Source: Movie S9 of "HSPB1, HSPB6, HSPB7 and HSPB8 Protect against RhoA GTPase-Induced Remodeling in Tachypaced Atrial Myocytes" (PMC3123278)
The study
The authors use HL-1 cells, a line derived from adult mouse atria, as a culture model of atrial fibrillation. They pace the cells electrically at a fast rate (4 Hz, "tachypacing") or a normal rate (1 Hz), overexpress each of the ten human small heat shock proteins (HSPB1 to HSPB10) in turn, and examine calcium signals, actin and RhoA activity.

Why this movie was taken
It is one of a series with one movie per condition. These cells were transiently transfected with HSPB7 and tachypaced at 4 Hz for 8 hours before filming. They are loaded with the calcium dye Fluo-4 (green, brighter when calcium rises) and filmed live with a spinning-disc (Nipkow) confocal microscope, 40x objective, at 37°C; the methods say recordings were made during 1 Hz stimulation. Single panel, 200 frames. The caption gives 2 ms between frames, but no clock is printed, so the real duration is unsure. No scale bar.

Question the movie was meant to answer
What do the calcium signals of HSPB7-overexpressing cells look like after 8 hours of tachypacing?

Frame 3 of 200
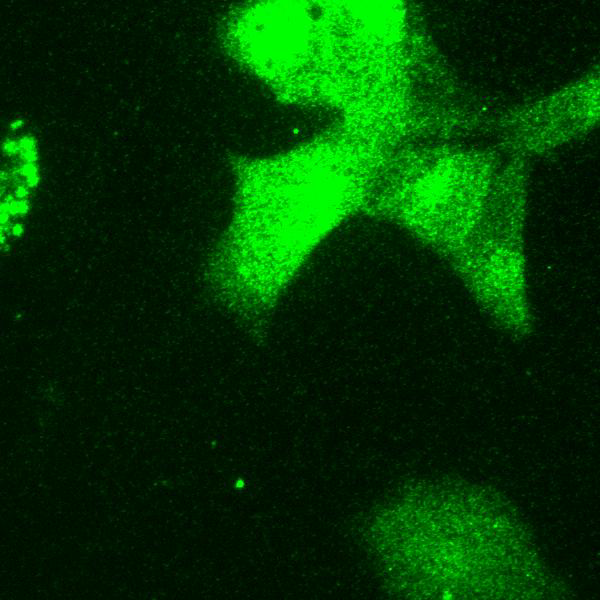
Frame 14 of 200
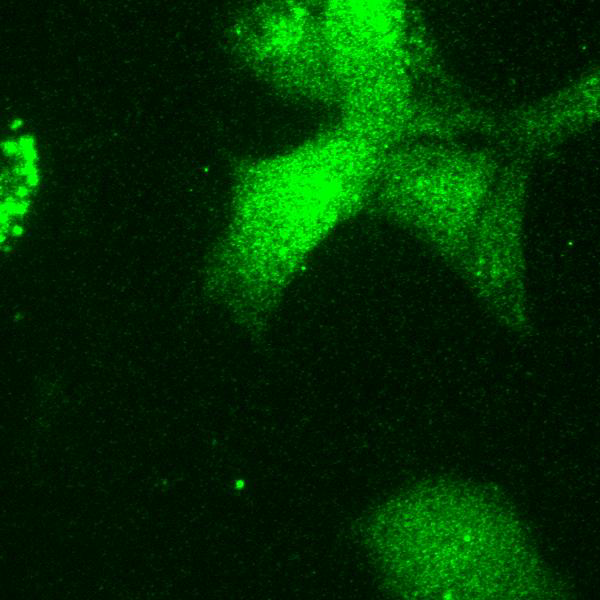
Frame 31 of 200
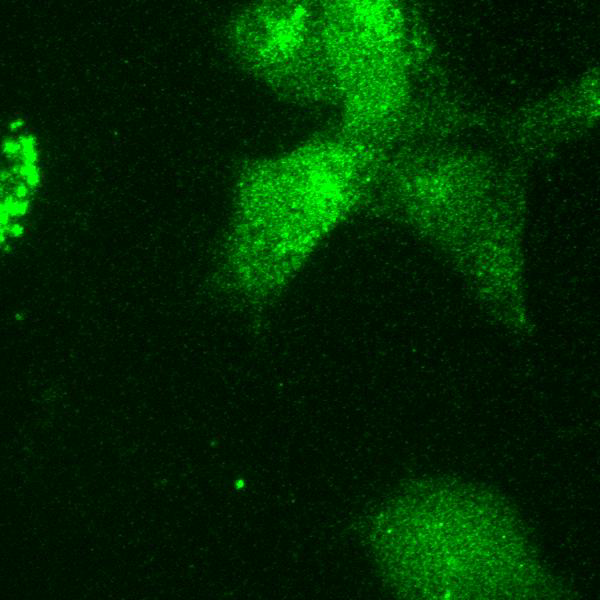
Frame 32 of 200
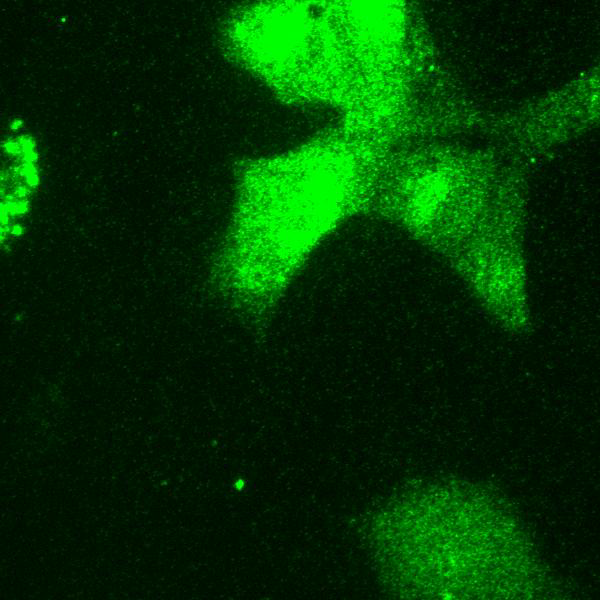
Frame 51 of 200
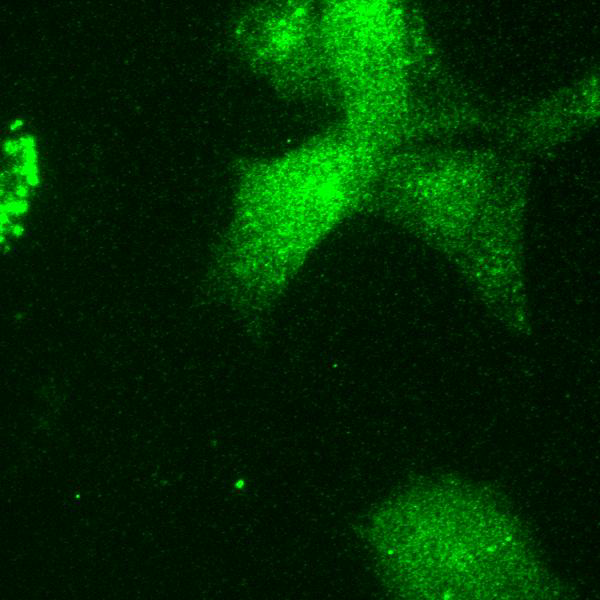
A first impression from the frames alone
One process switches between small early responses and large late ones while its neighbours stay regular. Seen: the notes put its rise at about threefold on beats 2 and 7 but only 0.7- to 1.8-fold on the others, while unsaturated parts of most neighbours repeat closely. On the large beats the process is barely raised at the upstroke (frames 32, 182), then very bright a few frames later (35-36, 186-188), with the outer part high for several frames. The smallest response (beat 3) directly follows the large beat 2. Known: atrial cells with few T-tubules can release calcium at the membrane without recruiting the interior, and deeper release then depends on store load and channel recovery. Inference: every beat may trigger a small local release, and only some beats recruit a second, delayed release along the process, leaving its store or channels unready for the next beat. This would be local propagation failure hidden inside a culture that captures every stimulus. Alternatives are failing excitation through the thin strand, or a wave arriving from the part of the cell outside the field. Beats 2 and 7 are too few to claim a five-beat period.

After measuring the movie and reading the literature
One cell arm's calcium response varies between beats
In one arm of cells at the edge of one movie, three of seven beats carry an extra calcium rise that is strongest at the outer end and fades inward, while neighbouring cells repeat nearly the same pulse every time.

Cells here follow the stimulus every 30 frames, and the responding neighbours measured repeat nearly the same calcium pulse. One process at the right field edge does not. After removing a 4-frame illumination flicker, its outer part rises by 0.96, 2.48, 0.56, 0.84, 1.68, 0.78 and 2.47 times baseline over seven beats, against a variation of 2-7% in strand and neighbours. Its resting level is flat before each beat, so the response changes and not diastolic calcium. The first reader's observation holds, with one correction: beat 5 is intermediate, so the behaviour is graded.

The cause cannot be tested in this movie: there is no voltage record, no store measurement, and most of the cell is out of view. What can be seen is this. All seven beats begin with a small rise, nearly together along the process. On three of seven (2, 5 and 7) more calcium appears one frame later. Subtracting small beats isolates it. It half-rises outer-end first across the outer 45 pixels in all three, and weakens inward, from 136 to 30 counts on the two large beats; on beat 5 it reaches less far. The same subtraction finds nothing beyond their own variation in strand and regular cells. Motion, stray light and repeated frames do not explain it.

Some measurements go against a travelling wave. The lags are below one frame, and clipped pixels pull the outer end earlier. Further in, the order is lost and on beat 7 reverses. Decay is later inward, but it is so in small beats too. In relative units the process is first brightest at mid-length. The added signal stops at nearly the same place, which would also suit a border between two cells.

The reader's 'small early plus larger late' description is therefore supported, while a failing wave, passive spread from a larger release outside the field, and an outer cell with a full action potential on only some beats all remain open. I favour variable release out of view, at about even odds. Smallest responses follow larger ones, but seven beats make that order easily chance.

None of five other movies shows a comparable patch, and twelve were not opened, so nothing ties this to HSPB7 or tachypacing. The paper averages transients, and the figures viewed show regular single-cell traces. Subcellular, longitudinally graded alternans with secondary release is already described in atrial cells. This is one unreplicated instance of a known kind; a voltage dye and the whole cell in view for 50 or more beats would decide its cause.

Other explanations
1. Variable electrical excitation of the outer cell (full action potential on 3 beats, reduced on 4), about 35%. For: separation within one frame of onset and nearly simultaneous over the outer part. Against: shared onset on every beat, graded beat 5. The needed test, voltage dye, cannot be run.
2. Two cells with a border near x 530-540, the outer variable and the inner regular. For: the excess stops at about the same place from frame +4 to +8; strand and inner part are regular or nearly so. Compatible with either cause; I cannot tell.
3. Passive spread of a larger out-of-field transient. It fits the falling amplitude and cannot be told from a failing wave.
4. One component scaling only in size. Against: the excess peaks at +3 to +4 frames, small beats near +2, and only part of the process changes. But a stronger, longer single release at the outer end would look similar, so this is weakened, not refuted.
5. Motion, focus, flicker, saturation, stray light, below 3%: edges and granules stay put, flicker removed, saturation shrinks the amplitude effect, background beside the process rises a few counts against more than 120.
6. Looped frames: rejected by noise correlation; the likeness of beats 1/6 and 2/7 is partly flicker phase, 150 frames being 37 flicker cycles.

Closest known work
Nearest opened: PMC9855423 (Banach & Blatter 2022). Same: atrial calcium alternans is subcellularly inhomogeneous, with transverse and longitudinal gradients and out-of-phase regions; a late secondary release component goes with refractoriness on the next beat. Differs: isolated rabbit cells, regular alternation at 1.6-2.5 Hz, room temperature, transverse line scans. Left as new: only an irregular, graded example in one HL-1 process at about 1 Hz.
PMC8063103 (opened): model of centripetal calcium propagation failing after rapid pacing, with alternans in some models. Differs: simulation, periphery to centre.
PMC4263367 (opened): model of human AF atrial alternans at rates near rest from release-channel kinetics. Differs: regular alternation in a model.
PMC3429053 (abstract only): model of ping waves.
PMC2269904 and PMC2342467 (Hüser 2000, Blatter 2002) could not be opened and may hold closer cases.
No closer HL-1 case appeared in the titles and openings searched.

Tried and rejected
Looped frames: rejected. Five-beat period: not supported; flicker phase contributes and beats are too few. Strict two-state behaviour: rejected, beat 5 is intermediate. Decay order as proof of travel: dropped, because small beats also decay later inward. Motion, stray light, saturation as the cause: rejected. First flicker fit failed with a code error and was redone. Wave speed: not given, no scale bar and lags below one frame. Events in S2, S8 and S15 are fading, drift or single beats. No test of whether clipping alone could create the rise order was run. No link to HSPB7 or tachypacing is claimed.

